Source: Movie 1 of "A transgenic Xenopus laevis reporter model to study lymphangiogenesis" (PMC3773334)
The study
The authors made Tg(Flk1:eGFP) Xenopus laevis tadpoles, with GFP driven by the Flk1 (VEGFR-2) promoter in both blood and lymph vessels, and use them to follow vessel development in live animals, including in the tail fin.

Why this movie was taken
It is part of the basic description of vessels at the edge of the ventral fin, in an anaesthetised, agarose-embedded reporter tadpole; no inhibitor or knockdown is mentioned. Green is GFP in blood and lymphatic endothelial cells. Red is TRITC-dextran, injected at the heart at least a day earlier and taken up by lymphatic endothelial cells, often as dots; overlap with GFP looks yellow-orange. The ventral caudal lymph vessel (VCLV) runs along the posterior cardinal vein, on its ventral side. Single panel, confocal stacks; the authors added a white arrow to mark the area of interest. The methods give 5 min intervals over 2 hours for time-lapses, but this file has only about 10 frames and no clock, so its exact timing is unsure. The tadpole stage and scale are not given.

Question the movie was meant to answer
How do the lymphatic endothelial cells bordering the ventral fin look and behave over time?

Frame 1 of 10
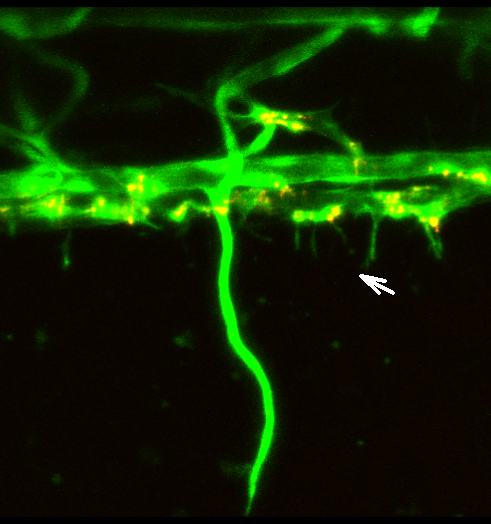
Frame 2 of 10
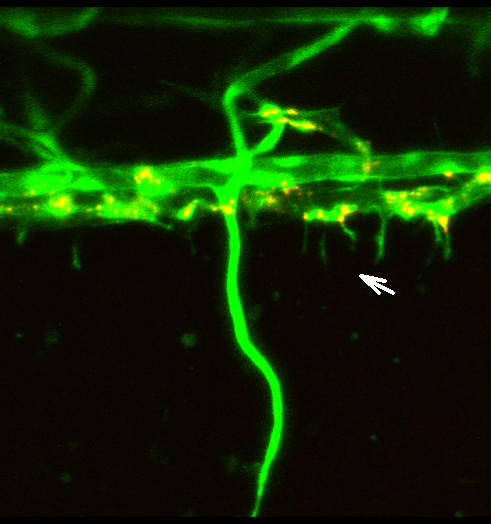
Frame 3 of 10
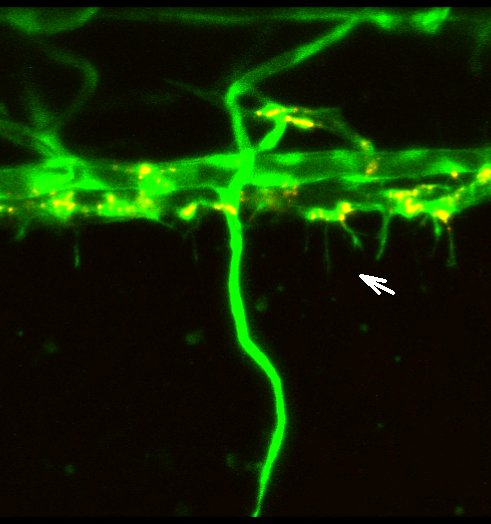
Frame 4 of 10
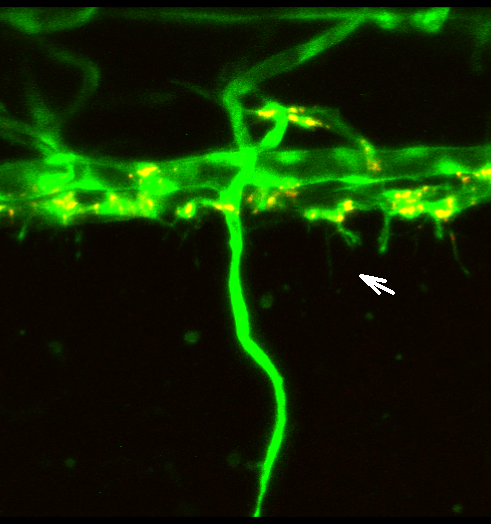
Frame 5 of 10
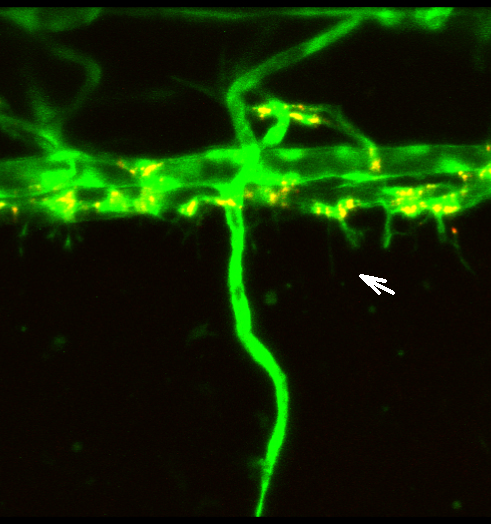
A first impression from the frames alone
One lymphatic process keeps growing while its neighbours are withdrawn. Seen: the arrow-marked process thickens and extends (frames 1-3), stalls with a forked tip (4-5), then grows through frame 10. The long thin filament on its fin-vessel side is lost by frame 6, as growth resumes, and the thick process on its other side shortens, mainly in frames 1-4 and 8-10. The cell body stays at the vein. Known: sprouting endothelia can select leaders by lateral inhibition. Inference: neighbouring lymphatic processes may compete for cytoplasm, membrane or guidance signal, so sprout selection could occur between protrusions before any cell leaves the vessel. One growing process is too few to exclude coincidence.

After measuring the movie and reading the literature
One lymph sprout grows while others shrink
In the single movie of one tadpole, one lymph-vessel sprout lengthened while one of its two immediate neighbours clearly shortened; the other grew alongside it before fading, and nothing in the timing shows that the sprouts compete.

Lymphatic endothelial cells on the ventral caudal lymph vessel carry thin protrusions facing the fin. The first reader saw one grow while both neighbours were withdrawn, and asked whether protrusions compete. The decisive tests (many animals, 3D tracking with marked cell membranes, ablation or pathway inhibition) cannot be run: there is one movie of one tadpole.

The growth is real. After drift removal the arrow-marked process gains 51 px, stalls in frames 2-5, and is two branches from frame 7. Of its two immediate neighbours, one clearly shortens: the thick process loses 30 px with steady shaft brightness and width. The other, the thin filament, grew alongside the arrow process (258 to 278, frames 1-4), then faded along its length, leaving a weak residue in frame 6. A branch of the arrow process then filled nearly the same column. Retraction, loss of focus and absorption cannot be told apart.

Two steady opposite trends always correlate, so I compared steps. Growth and shrinkage gave r = -0.09 (p = 0.42), and opposite moves occurred in 6 of 9 steps against 6.2 expected from how often each happens. The test would find coupling of half the growth 77% of the time, but coupling of 0.3 only 44%. Summed GFP over the neighbouring processes rose from 391 to 715, so neighbours' losses cannot fund the gain; competition for signal or tension is untouched by this.

Some measurements go the other way. The next thin process also vanished. Left of the fin vessel, one of four processes lengthened while three shrank or disappeared in frames 7-10. A two-step lag gave r = -0.80, though among five lags with changing sign. Both clusters were judged after their outcome was known, and several losses fall in one frame interval, when depth changes are hard to exclude.

I therefore favour ordinary turnover with one sprout consolidating, at about 60%; independence is inferred, not shown. The cause is untested. The paper reports the outgrowth and filopodia and shows multiple protrusions in Fig. 2; the text read does not mention shortening neighbours, and Figs. 1, 3, 4 and the supplement do not plot it. The nearest known result is extending and retracting protrusions in zebrafish tip cells, with neighbour retraction during tip selection and competing arms in culture. What is left as new is only the lymphatic, frog-tail setting in one animal.

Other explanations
1) Competition between protrusions (about 20%). For: opposite net trends; 1 winner and 3 losers in the left cluster, with +16 and -22 px in the same frame interval 8-9; post hoc lag +2 r = -0.80. Against: no same-step anticorrelation; thick neighbour held at 254 in frames 5-7 while the arrow process gained 14 px; filament grew alongside in frames 1-3; summed GFP rose, against a fixed shared pool of visible cytoplasm. Competition for signal or tension is not tested by that sum.
2) Absorption or reuse of the thin filament by the growing sprout (about 40% for that filament; compatible with either reading). For: bright spot at its base in frame 6, same column filled in frames 7-8. Against: continuity cannot be followed.
3) Depth, focus or tilt as the main cause (about 15%). For: 36 px drift, sharpness 5.4 to 4.4, several losses within frames 8-9, no z data. Against: steady shaft brightness and width and crisp tips.
4) Dll4/Notch lateral inhibition, a subtype of 1 (under 5%): untested; no cell boundaries, Notch reporter or inhibitor.

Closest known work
Nearest, opened in passages: PMC12702683, zebrafish brain tip cells extend and retract multiple protrusions, then move directionally. Same: endothelial protrusion turnover in vivo before directed growth. Different: blood vessels, Cxcr4 and Cxcl12b.
PMC4720519 (opened in passages): of two neighbouring aortic cells starting to sprout, the one losing calcium oscillations retracts; Dll4/Notch implicated. Same: one leads while a neighbour retracts. Different: arterial, cell identity and signalling measured.
PMC12757058 (opened in passages): arms of a cultured umbilical vein endothelial cell compete by seesaw oscillations. Same: competition between protrusions. Different: micropatterned culture, not lymphatic.
Abstract only: PMC6516831, PMC8205915, PMC4654812. Left as new: only the description of such turnover on the frog VCLV, in one animal. No paper on this was seen in the ten searches, which cover open titles and abstracts only.

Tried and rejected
Drift as cause: rejected after registration. Bleaching: mean green steady at 37-40. Strong same-step coupling: not supported. Fixed shared pool of GFP: not supported, total rises. Lagged correlations: post hoc, signs flip. Ridge tracking of the filament stopped early in frames 5-6 (244, 248) as signal fell below threshold, and was replaced by contrast profiles. A shared filament-plus-arrow window was not used for tips, but is used for the GFP sum. The saturation count in a check was invalid (negative values, from the arrow mask) and is not used. The black mark in frame 10 lies below the thick neighbour's tip.

